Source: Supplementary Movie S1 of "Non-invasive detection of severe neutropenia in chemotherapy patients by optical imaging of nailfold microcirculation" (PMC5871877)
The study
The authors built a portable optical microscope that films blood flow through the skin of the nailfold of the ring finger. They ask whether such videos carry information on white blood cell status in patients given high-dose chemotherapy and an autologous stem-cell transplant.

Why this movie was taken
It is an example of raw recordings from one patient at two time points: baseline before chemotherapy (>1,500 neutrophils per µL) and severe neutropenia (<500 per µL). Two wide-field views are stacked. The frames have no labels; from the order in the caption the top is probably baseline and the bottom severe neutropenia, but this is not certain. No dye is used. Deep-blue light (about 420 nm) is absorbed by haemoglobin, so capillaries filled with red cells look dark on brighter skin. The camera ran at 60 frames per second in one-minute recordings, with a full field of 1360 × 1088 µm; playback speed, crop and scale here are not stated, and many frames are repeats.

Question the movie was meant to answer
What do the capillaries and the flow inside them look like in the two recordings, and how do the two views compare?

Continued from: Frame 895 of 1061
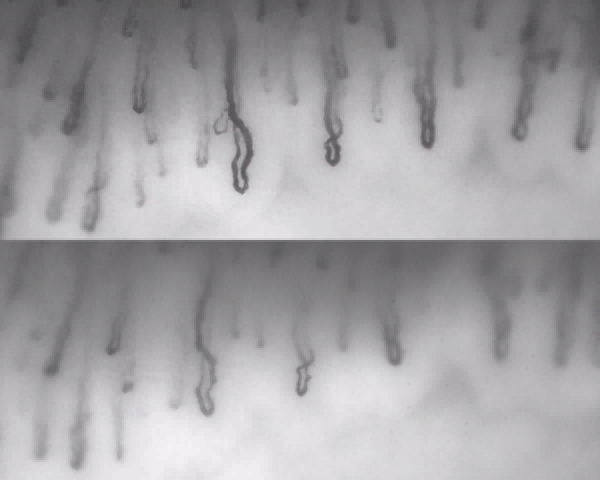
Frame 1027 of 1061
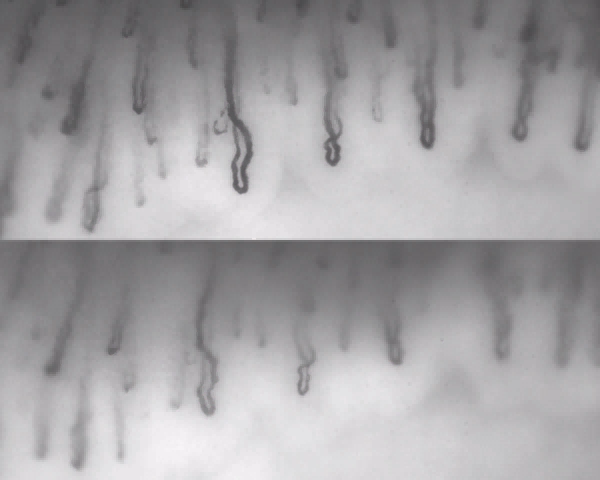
Both long loops pass a clear gap late in this interval. In the upper one, after the earlier notch fades up the thick limb, a new opening appears below the kink, travels down the narrow arterial limb in about twelve frames and closes toward the apex. In the lower one, a long red-cell-poor stretch opens the thin limb, reaches the apex two frames later, and then clearly thins the thick limb as it climbs out. This is the second clear gap of the lower loop, and like the first it moves about 12 pixels per frame, more than twice the upper loop's pace. Because the views are separate recordings, the near coincidence is chance.

The upper twisted loop passes three gaps along its feeding limb and ring, each clearing without lodging.

The tiny side loop at the upper long loop's kink breaks into fragments around the new gap, recovers, and is broken again at the end while the limb beside it stays sharp, so sparse red cells are likelier than defocus. A very faint ring in the matching place beside the lower kink supports the same-nailfold reading. The lower view is therefore not free of gaps, though the upper still has many more.

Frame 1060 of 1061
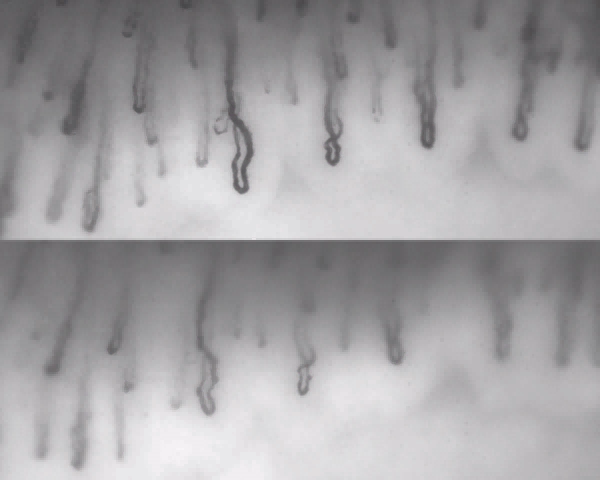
The upper twisted loop passes one last gap: its feeding limb opens, the opening crosses over and breaks one side of the ring, and the ring is closed again by the end. The upper long loop stays packed through its narrow arterial limb, apex and thick limb. Narrower vessels still fill unevenly. The side loop at the kink fragments, regains a fuller ring, then ends broken again. The small loop beyond the twisted one gathers a dark tip, then ends pale, as sparse red cells in plasma would look.

In the lower view, the twisted ring ends uneven along one side, and the long loop shows no definite travelling gap.

Across the movie, nine clear gaps descended the upper long loop and two its lower counterpart, although blood in the lower loop moved about twice as fast and so more of it passed. Both lower gaps stood out as plainly from their background as the upper ones, so contrast alone does not hide gaps of that size. That supports baseline above and neutropenia below, but short or faint gaps below, plasma gaps and a small count prevent a firm conclusion.

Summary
Nailfold capillaries are hairpin loops in which an arterial limb carries blood to an apex and a venous limb drains it. Haemoglobin makes packed red cells dark, so plasma or a white cell that interrupts the column appears as a pale gap. Both beds kept their architecture throughout, and most larger loops stayed filled.

In the upper view, nine clear gaps descended the long loop's narrow limb (at about frames 151–161, 183–191, 239–247, 251–261, 463–475, 707–719, 849–859, 879–893 and 991–1003), showing that this limb is arterial. Each shortened on the way, rounded the apex and faded into a pale streak in the thick limb. Its twisted neighbour passed about nineteen gaps, from frame 53 to 1050. The lower long loop broke clearly twice (frames 89–97 and 989–1001), and both gaps can be followed round its apex. Nothing lodged. Narrow loops filled unevenly, most clearly in the upper view.

The study's full-minute companion movie (S3) shows the same upper long loop and the same gap sequence. Matching the two gives a steady 40 file frames per second, so about 26 s are shown. If the strip spans the full 1360 µm, gaps ran at roughly 0.4–0.8 mm/s in the upper long loop and, assuming the same frame rate, about 1.1 mm/s in the lower.

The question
Partly answered. Both recordings show stable, mostly filled hairpin loops, and matching shapes suggest the same nailfold (frames 4, 1060). The upper vessels are darker and sharper; the lower ones look paler, and red cells cross the lower long loop faster. The upper long loop passed nine clear gaps (frame 469 shows one just past mid-limb) and its lower counterpart two (frames 89, 991), although more blood probably passed below. Raters in the companion movie marked events at the same nine times. The lower gaps were as distinct from their background as the upper ones, so complete gaps would not be lost to low contrast, but short or partial ones could be. This fits baseline above and neutropenia below. The view identities remain unconfirmed, however, and assigning them from gap counts would be circular as evidence about neutrophils. Only about 1 nL probably crossed the upper limb, where 1,500 neutrophils per µL would give one or two. Nine gaps therefore imply a higher count, other leukocytes, or some plasma gaps.

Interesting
First, gaps in the upper long loop often arrive close together (frames 151–191, 239–261, 849–893), then cease, while the twisted loop keeps its own schedule. This could reflect uneven red-cell supply from the arterioles, or white cells bunching upstream. I am sure of the closeness, but not the cause. Testing whether intervals over the full minute depart from random arrival, with labelled leukocytes in an animal model, would help.

Second, gaps are sharp in the narrow arterial limb but become faint pale streaks in the thick limb (frames 893–909), and they slow there. Red cells probably close up plasma gaps or surround a white cell in the wider lumen. The pattern is clear; the mechanism is a guess. Following gaps through the apex at higher magnification, with lumen width measured, would test it.

Third, small loops break into beads and refill while larger neighbours stay packed (frames 796, 1060), and the small loop beyond the twisted one stays paler after about frame 630. Red cells may distribute unequally among branches, but the bed also shifted then, so focus or pressure could contribute. Confidence is low to moderate. Focus-stabilised imaging with simultaneous red-cell flux measurements, before and during finger warming, could separate supply from defocus.

